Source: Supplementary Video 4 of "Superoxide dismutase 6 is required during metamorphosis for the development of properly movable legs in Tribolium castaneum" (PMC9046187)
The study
The authors inject double-stranded RNA (dsRNA) into T. castaneum (GA-1 strain) to deplete TcSOD6, an antioxidant enzyme, either one day before the pupal moult or on the day of adult eclosion. They then examine the adults, including filming their movement.

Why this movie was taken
It is the negative control for the adult-injection experiment. The beetle received dsRNA against TcVer (tryptophan oxygenase, a gene required for normal eye pigmentation) immediately after adult eclosion; its counterpart, Video 3, shows a beetle given TcSOD6 dsRNA at the same stage. Adults injected this way were examined at 5 days old. One whole live beetle is filmed in a single panel, seen from its underside, in ordinary colour with a digital light microscope; there are no fluorescent markers. No clock or scale bar is visible, and the frame interval is not stated.

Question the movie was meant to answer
How does a control beetle injected as a new adult move its legs and body?

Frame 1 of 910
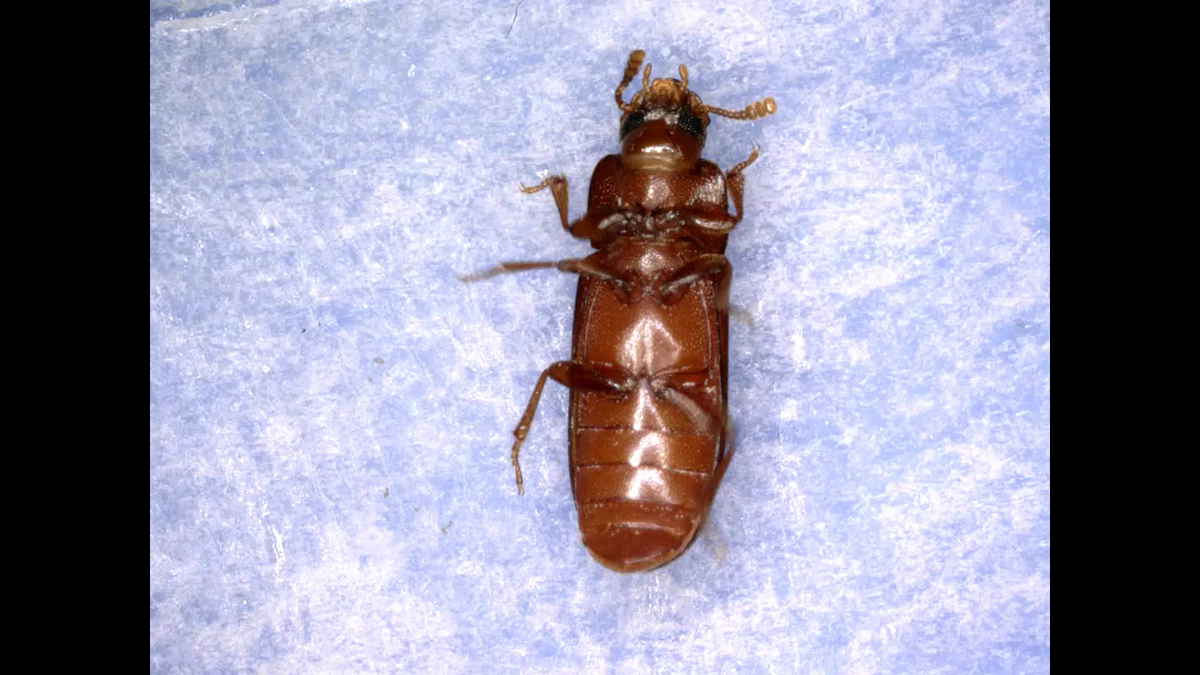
The system is an adult flour beetle's locomotor machinery, challenged by lying on its back. Three pairs of jointed legs hang from the thorax, and muscles in the thorax and legs pull on stiff cuticle to move each segment. In insects generally, motor neurons in the thoracic ganglia drive these muscles in rhythms, tuned by load and joint sensors and by commands from the brain. Without tarsal contact, an overturned insect typically searches with its legs and tries to right itself.

This beetle received TcVer dsRNA, so it should show what injection and an RNAi response alone do to movement, for comparison with SOD6 depletion. SOD6 normally helps limit superoxide damage, to which neurons and muscle could be vulnerable. The eyes are still dark, as expected if their pigment was laid down before the injection at eclosion.

The beetle appears active. Its antennae are spread, and the legs are held in different postures: the right hind leg reaches out from the body while the forelegs are flexed. The outer right middle leg and the left middle and hind legs are smeared while the trunk is sharp, probably because they are swinging, though some could be out of focus. The darkly tanned cuticle indicates a mature exoskeleton. One frame cannot show rhythm or coordination.

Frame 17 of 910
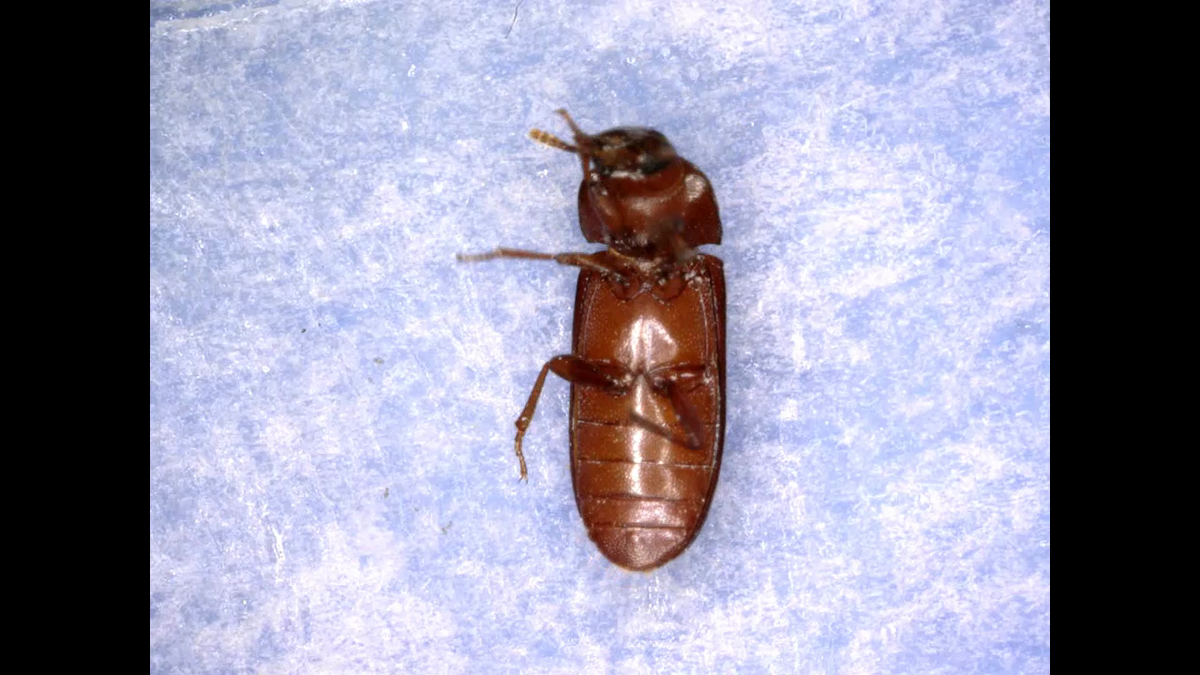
The beetle adds a trunk movement to its leg searching: by frame 17 its prothorax and head have flexed ventrally and twisted toward its right. The head looks foreshortened and blurred, and a notch opens between the prothorax and the elytral bases. The head was already tipping at frame 12. Muscles spanning the joint between prothorax and mesothorax probably shorten more on the right, shifting weight as part of a righting attempt, though no roll follows yet. The rest of the body stays put, except that a pale rim slides out beyond the last sternite at frames 3–13 and is withdrawn again as the forebody tucks. The terminal abdominal segments may be telescoping, but hindwing tips could look similar.

All six legs change posture within 16 frames, confirming that the earlier smearing was largely swing. The left foreleg sweeps over the prothorax, reaches outward, then folds again. The right hind leg draws in over the abdomen and re-extends, and the right middle leg also returns to an outstretched pose. Repeated flexion and extension suggests that thoracic motor circuits alternate antagonist muscles without foothold. The two sides often differ, but this stretch is too short to establish a gait.

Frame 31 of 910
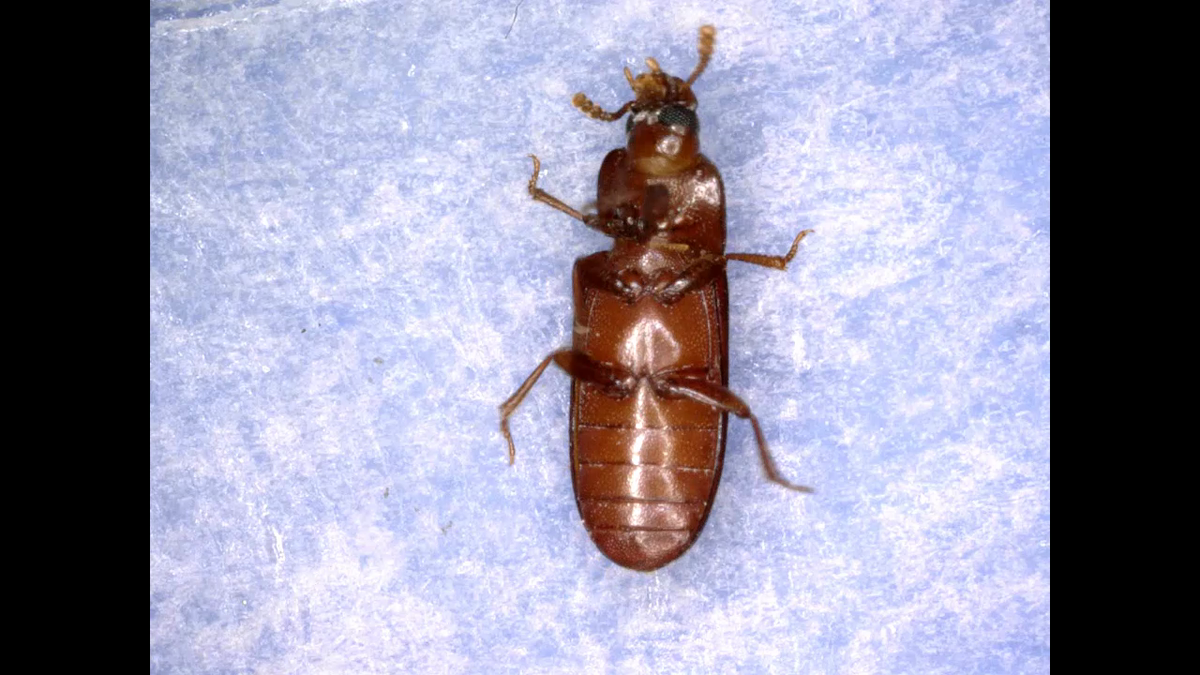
The beetle reverses its trunk flexion: the head lifts out of its tuck by frame 19, and by frame 24 the forebody is stretched forward, exposing the pale neck and spread mouthparts. The prothorax then swings toward the beetle's left, so by frame 31 the notch at the elytral bases has moved to the right side. Dorsal muscles probably extend the joint between prothorax and mesothorax while left-sided muscles bend it back. Overturned beetles can right themselves by arching and pushing, but the abdomen stays put and no roll follows, so exploratory stretching is also possible.

The left middle leg reaches out by frame 19 and stays extended, tarsus curled in later frames, while its right partner sweeps between outstretched and tucked positions. The left leg may be bracing or seeking a grip. Both hind legs fold over the abdomen at frame 24, and both are extended at frame 31, so the left-right phase varies, which fits flexible searching better than a fixed walking gait.

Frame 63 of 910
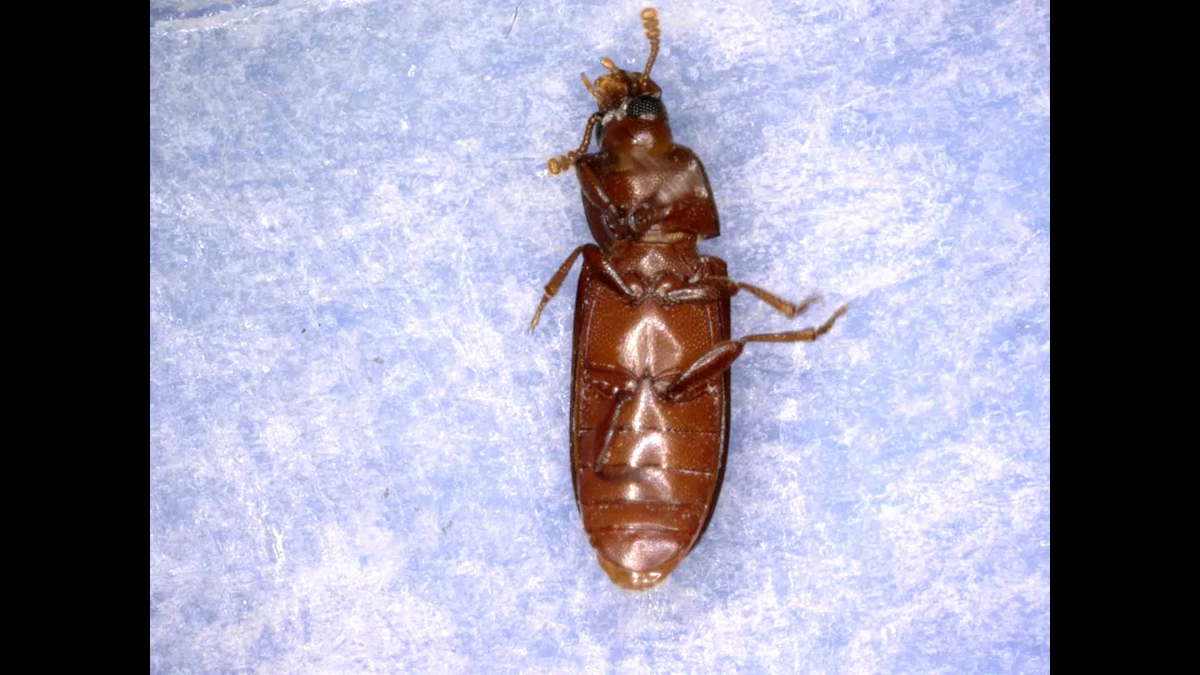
The beetle recruits its abdomen again, as well as its forebody. The pale rim, hidden since the first tuck, reappears at the abdominal tip by frame 42 and projects clearly beyond the elytra by frame 63, farther than at frames 3–13. The terminal segments may be telescoping out, driven by abdominal muscles and hemolymph pressure, perhaps to push against the surface. Hindwing tips slipping out from under the elytra could look similar. The prothorax comes back to near the midline by frame 47, then bends toward the beetle's right by frame 63, opening the notch on the left. Opposing muscles across this joint therefore seem to take turns, yet no roll follows.

The right hind leg folds over the abdomen and re-extends about every 10–12 frames, while the left hind leg sweeps fore and aft without folding. The left middle leg holds its outstretched posture until frame 58, then swings rearward as the forebody bends, which fits a failed brace or a renewed search. Vigorous movement of all six legs argues against gross motor impairment in this control.

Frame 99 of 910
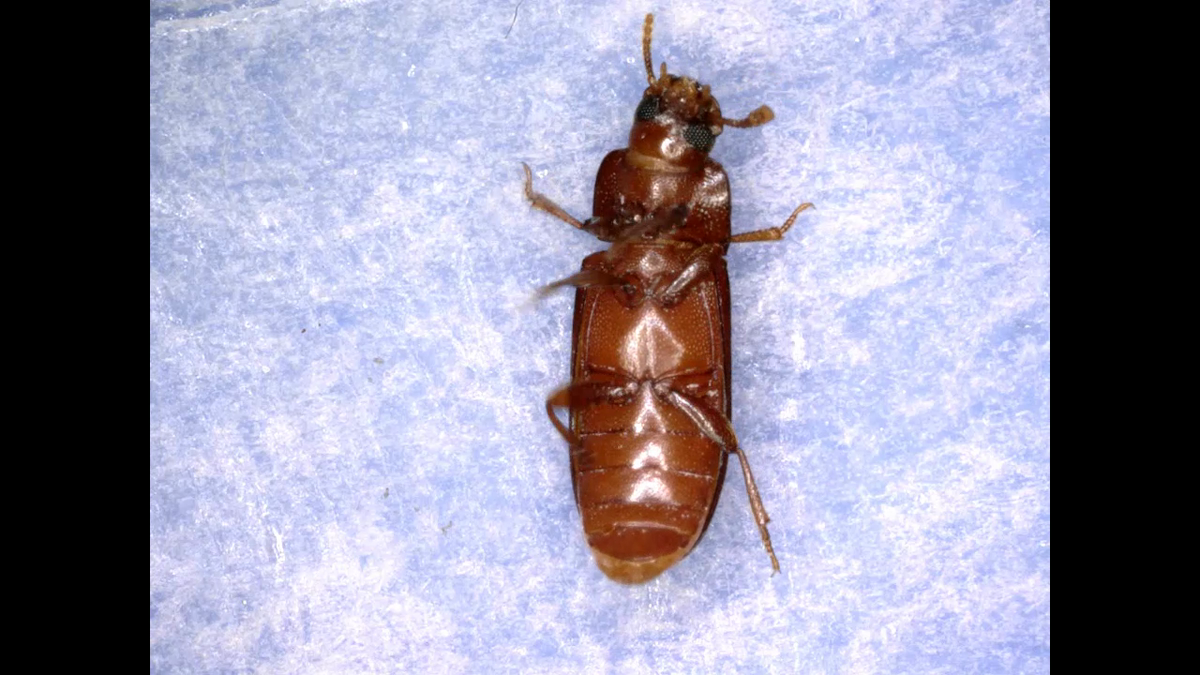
The beetle runs through another tuck-and-stretch cycle. With the prothorax still bent toward its right, it flexes ventrally at frame 75, so the head is foreshortened. The head then lifts, and by frames 87–99 the forebody has extended and come back near the midline, closing the notch on the left. Flexor and extensor muscles at the prothorax-mesothorax joint probably take turns again, but without leverage against the ground no roll follows.

The right hind leg is folded at frames 63, 75, 87 and 99 and extended in between, a cycle of about 12 frames that suggests rhythmic flexor-extensor drive. The left hind leg sweeps without matching it consistently, while the left middle leg returns to its outstretched pose, so motor output differs among legs. The pale rim stays out beyond the abdominal tip through every posture, so this extension far outlasts the one at frames 3–13. At 85–99 the last sternite is foreshortened while the rim still shows broadly, so the tip has probably also tilted ventrally.

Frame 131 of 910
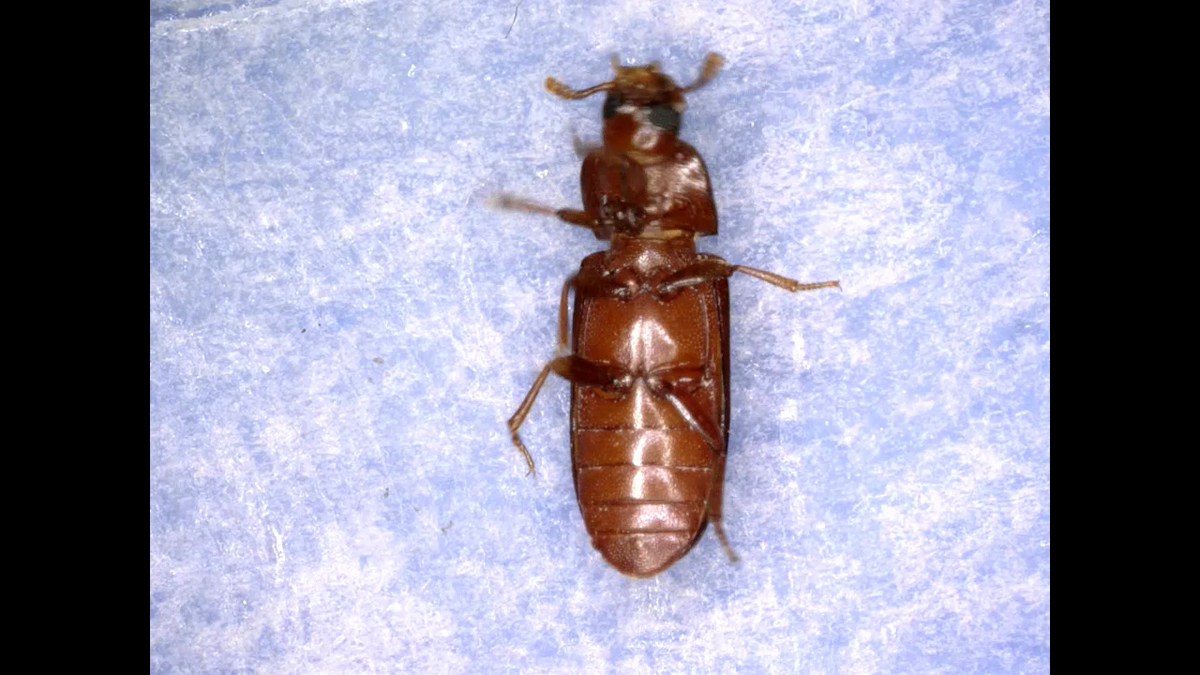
The beetle keeps searching with its legs, then makes another forebody stretch without gaining the purchase to roll. Its head pitches ventrally and turns toward its left by frame 110, lifts again by frames 115–120, and straightens by 126. At frame 131 the prothorax has extended and twisted, exposing pale membrane before the mesothorax on the left. Its neck and trunk muscles can therefore act partly separately: the head moves while the trunk joint stays nearly straight.

The right hind leg folds at frames 110 and 126 with extension between, continuing its cycle. The left middle leg leaves its outstretched pose, sweeps rearward to cross the left hind leg at frame 120, and reaches out again by 131. This could be brief rubbing or simply overlapping search strokes.

The pale rim shrinks as the last visible sternite comes to nearly cover it, the second withdrawal in the movie. A reversible movement of the terminal abdomen, or re-covered hindwing tips, fits best.

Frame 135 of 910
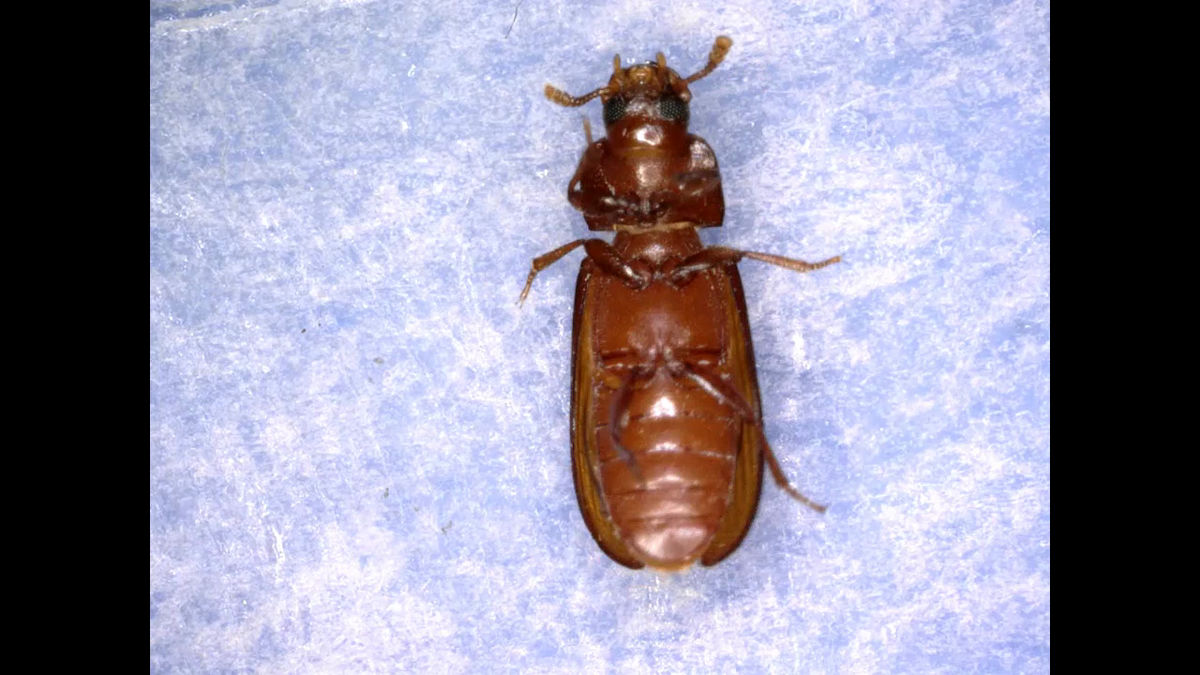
The beetle now opens its elytra, adding the wing-bearing segments to its struggle. A narrow strip beyond the left flank shows at frame 132. By frame 135 both elytra have swung outward, exposing their undersides and parting at the tips, while the hindwings stay folded. Muscles at the mesothoracic elytral hinges probably drive this. The forebody also untwists and extends straight, baring membrane ahead of the mesothorax on both sides. In other beetles, moving the prothorax helps release the elytral bases, so the two actions may be linked. Other overturned beetles, such as ladybirds, push with their elytra to right themselves. That is likely here, but flight preparation is possible, and no roll follows yet.

The right hind leg sweeps rearward at frame 132, then folds over the abdomen, while the right middle leg reaches out. The left middle leg stays outstretched. The pale tissue reappears between the parted elytral tips, compatible with hindwing tips or the terminal abdomen.

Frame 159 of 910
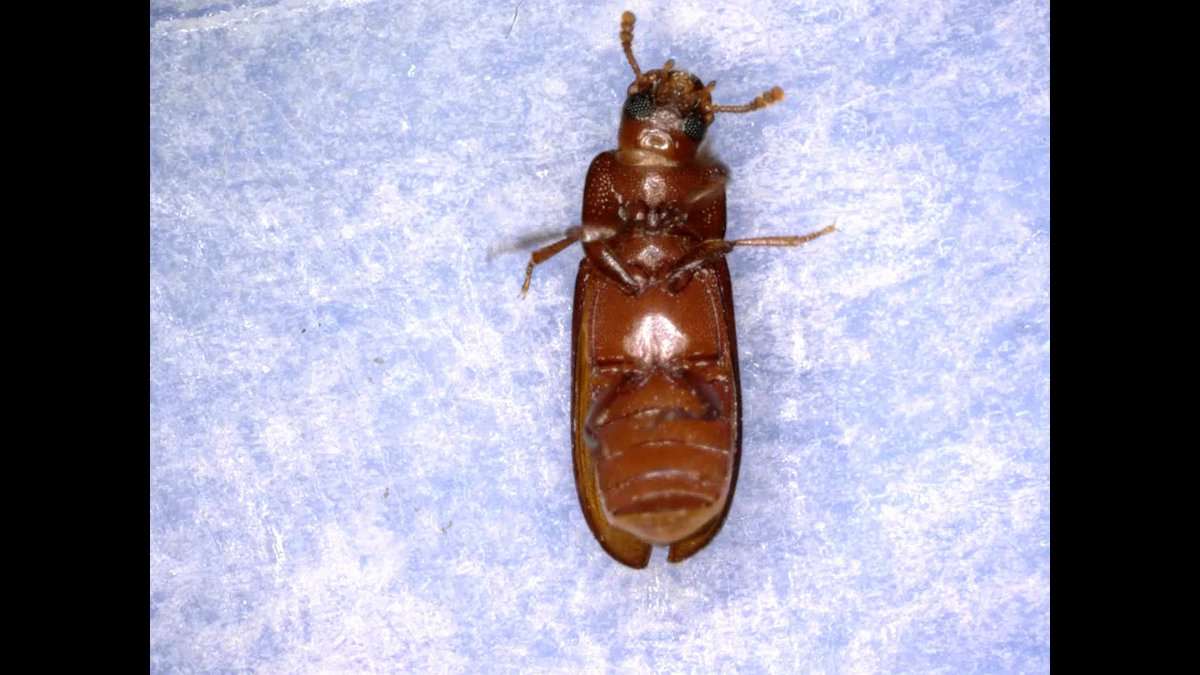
The beetle widens its elytral opening, then adds a ventral abdominal curl. The gap between the elytral tips grows through frame 143, mostly as the left elytron swings out, until the rear of the body is about 45% wider than with the elytra shut. By frame 147 the abdominal tip has drawn forward from the elytral tips and lifted, with the rear sternites foreshortened and crowded. Ventral longitudinal muscles probably shorten to bend the abdomen, and the spread elytra may be pressing on the ground, but the beetle gains no roll. The left elytron swings back inward by frames 155–159, leaving only a small gap, so this attempt appears to be relaxing while the abdomen stays curled.

The pale tip moves with the abdomen, so the earlier pale rim was more likely terminal abdomen than hindwing. The hindwings never unfold, which argues against flight.

The prothorax closes its membrane gap by frame 151, then the head stretches and turns left, baring the neck. The hind legs alternate at frames 139–143 but are both folded by 155–159, while the left middle leg stays outstretched, perhaps as a brace.

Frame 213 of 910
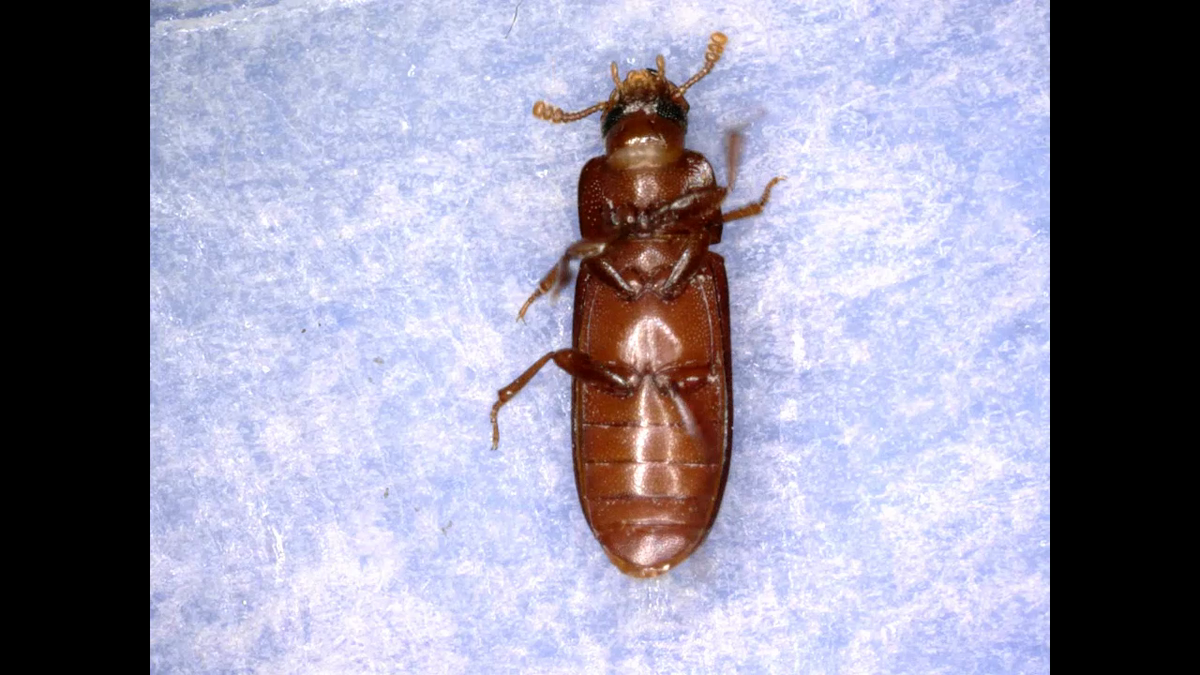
The beetle abandons its elytra-and-abdomen push and returns to leg searching. By frame 168 the abdomen has uncurled and the elytral tips have come together, leaving a strip of the right elytron's underside that is hidden by 177. The abdominal and elytral muscles have probably reversed a brief shared effort that gave no roll. The abdominal tip then slides out and back on its own around 183 and again around 209, with the elytra shut, so its muscles can act without the elytral ones.

The hind legs change their pairing within a few strokes. They extend together at 177–179, 189 and 197–201 and fold together at 181–183 and 193–195, about 10–12 frames per cycle, then split, with the left out at 203–209 while the right folds, and the right out at 211–213. Each leg thus appears to have its own rhythm, falling in and out of step with its partner. The left middle leg folds at 168 and 195 between reaches, so it was not a lasting brace.

The head pitches ventrally at 187–197 while the prothorax stays flat. By 204 the prothorax has bent toward the right, opening the left notch, and the head has turned the same way. The left foreleg reaches beside the head, perhaps searching or beginning to groom. Continued vigorous movement after the failed push gives no sign of fatigue in this control.

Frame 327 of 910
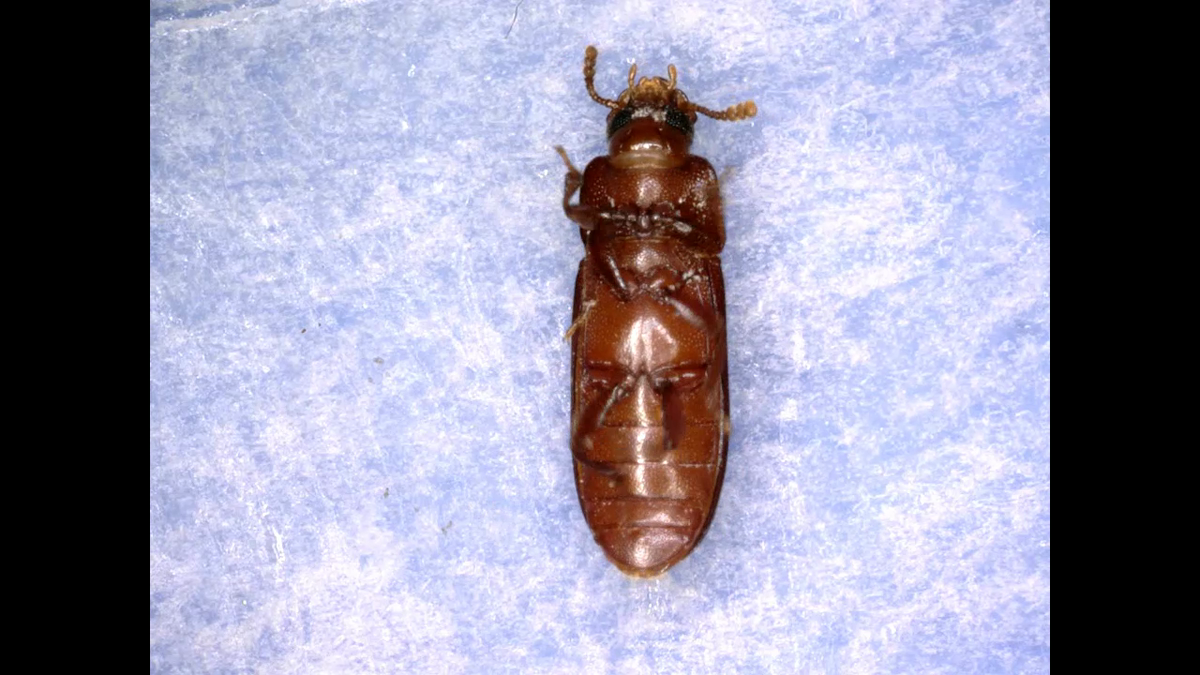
The beetle shifts from bending its forebody to searching mainly with its legs. At frame 232 the prothorax and head still bend toward its right, but by 270 muscles on both sides of the trunk joint have probably balanced their pull: the left notch is nearly closed and the forebody stays almost straight through 327, apart from a brief ventral pitch of the head around 301. The elytra remain shut, so the beetle makes no new elytral push, but its abdominal tip telescopes out and back three times, furthest near 253, 282 and 321. The trunk joint can therefore rest while the abdomen keeps working.

The right foreleg reaches beside the antenna at 232 and overlaps its club at 245–257. This may be brief antennal contact or grooming, but overlap could look the same. The middle legs fold and reach again: the right one lies along the flank at 270, is fully outstretched at 308 and is folded by 327. The right hind leg still extends about every 10 frames, though its reach is shorter than before, while the left mostly works over the abdomen. All legs lie close to the body at 327, yet blur in several suggests continuing motor drive rather than quiescence.

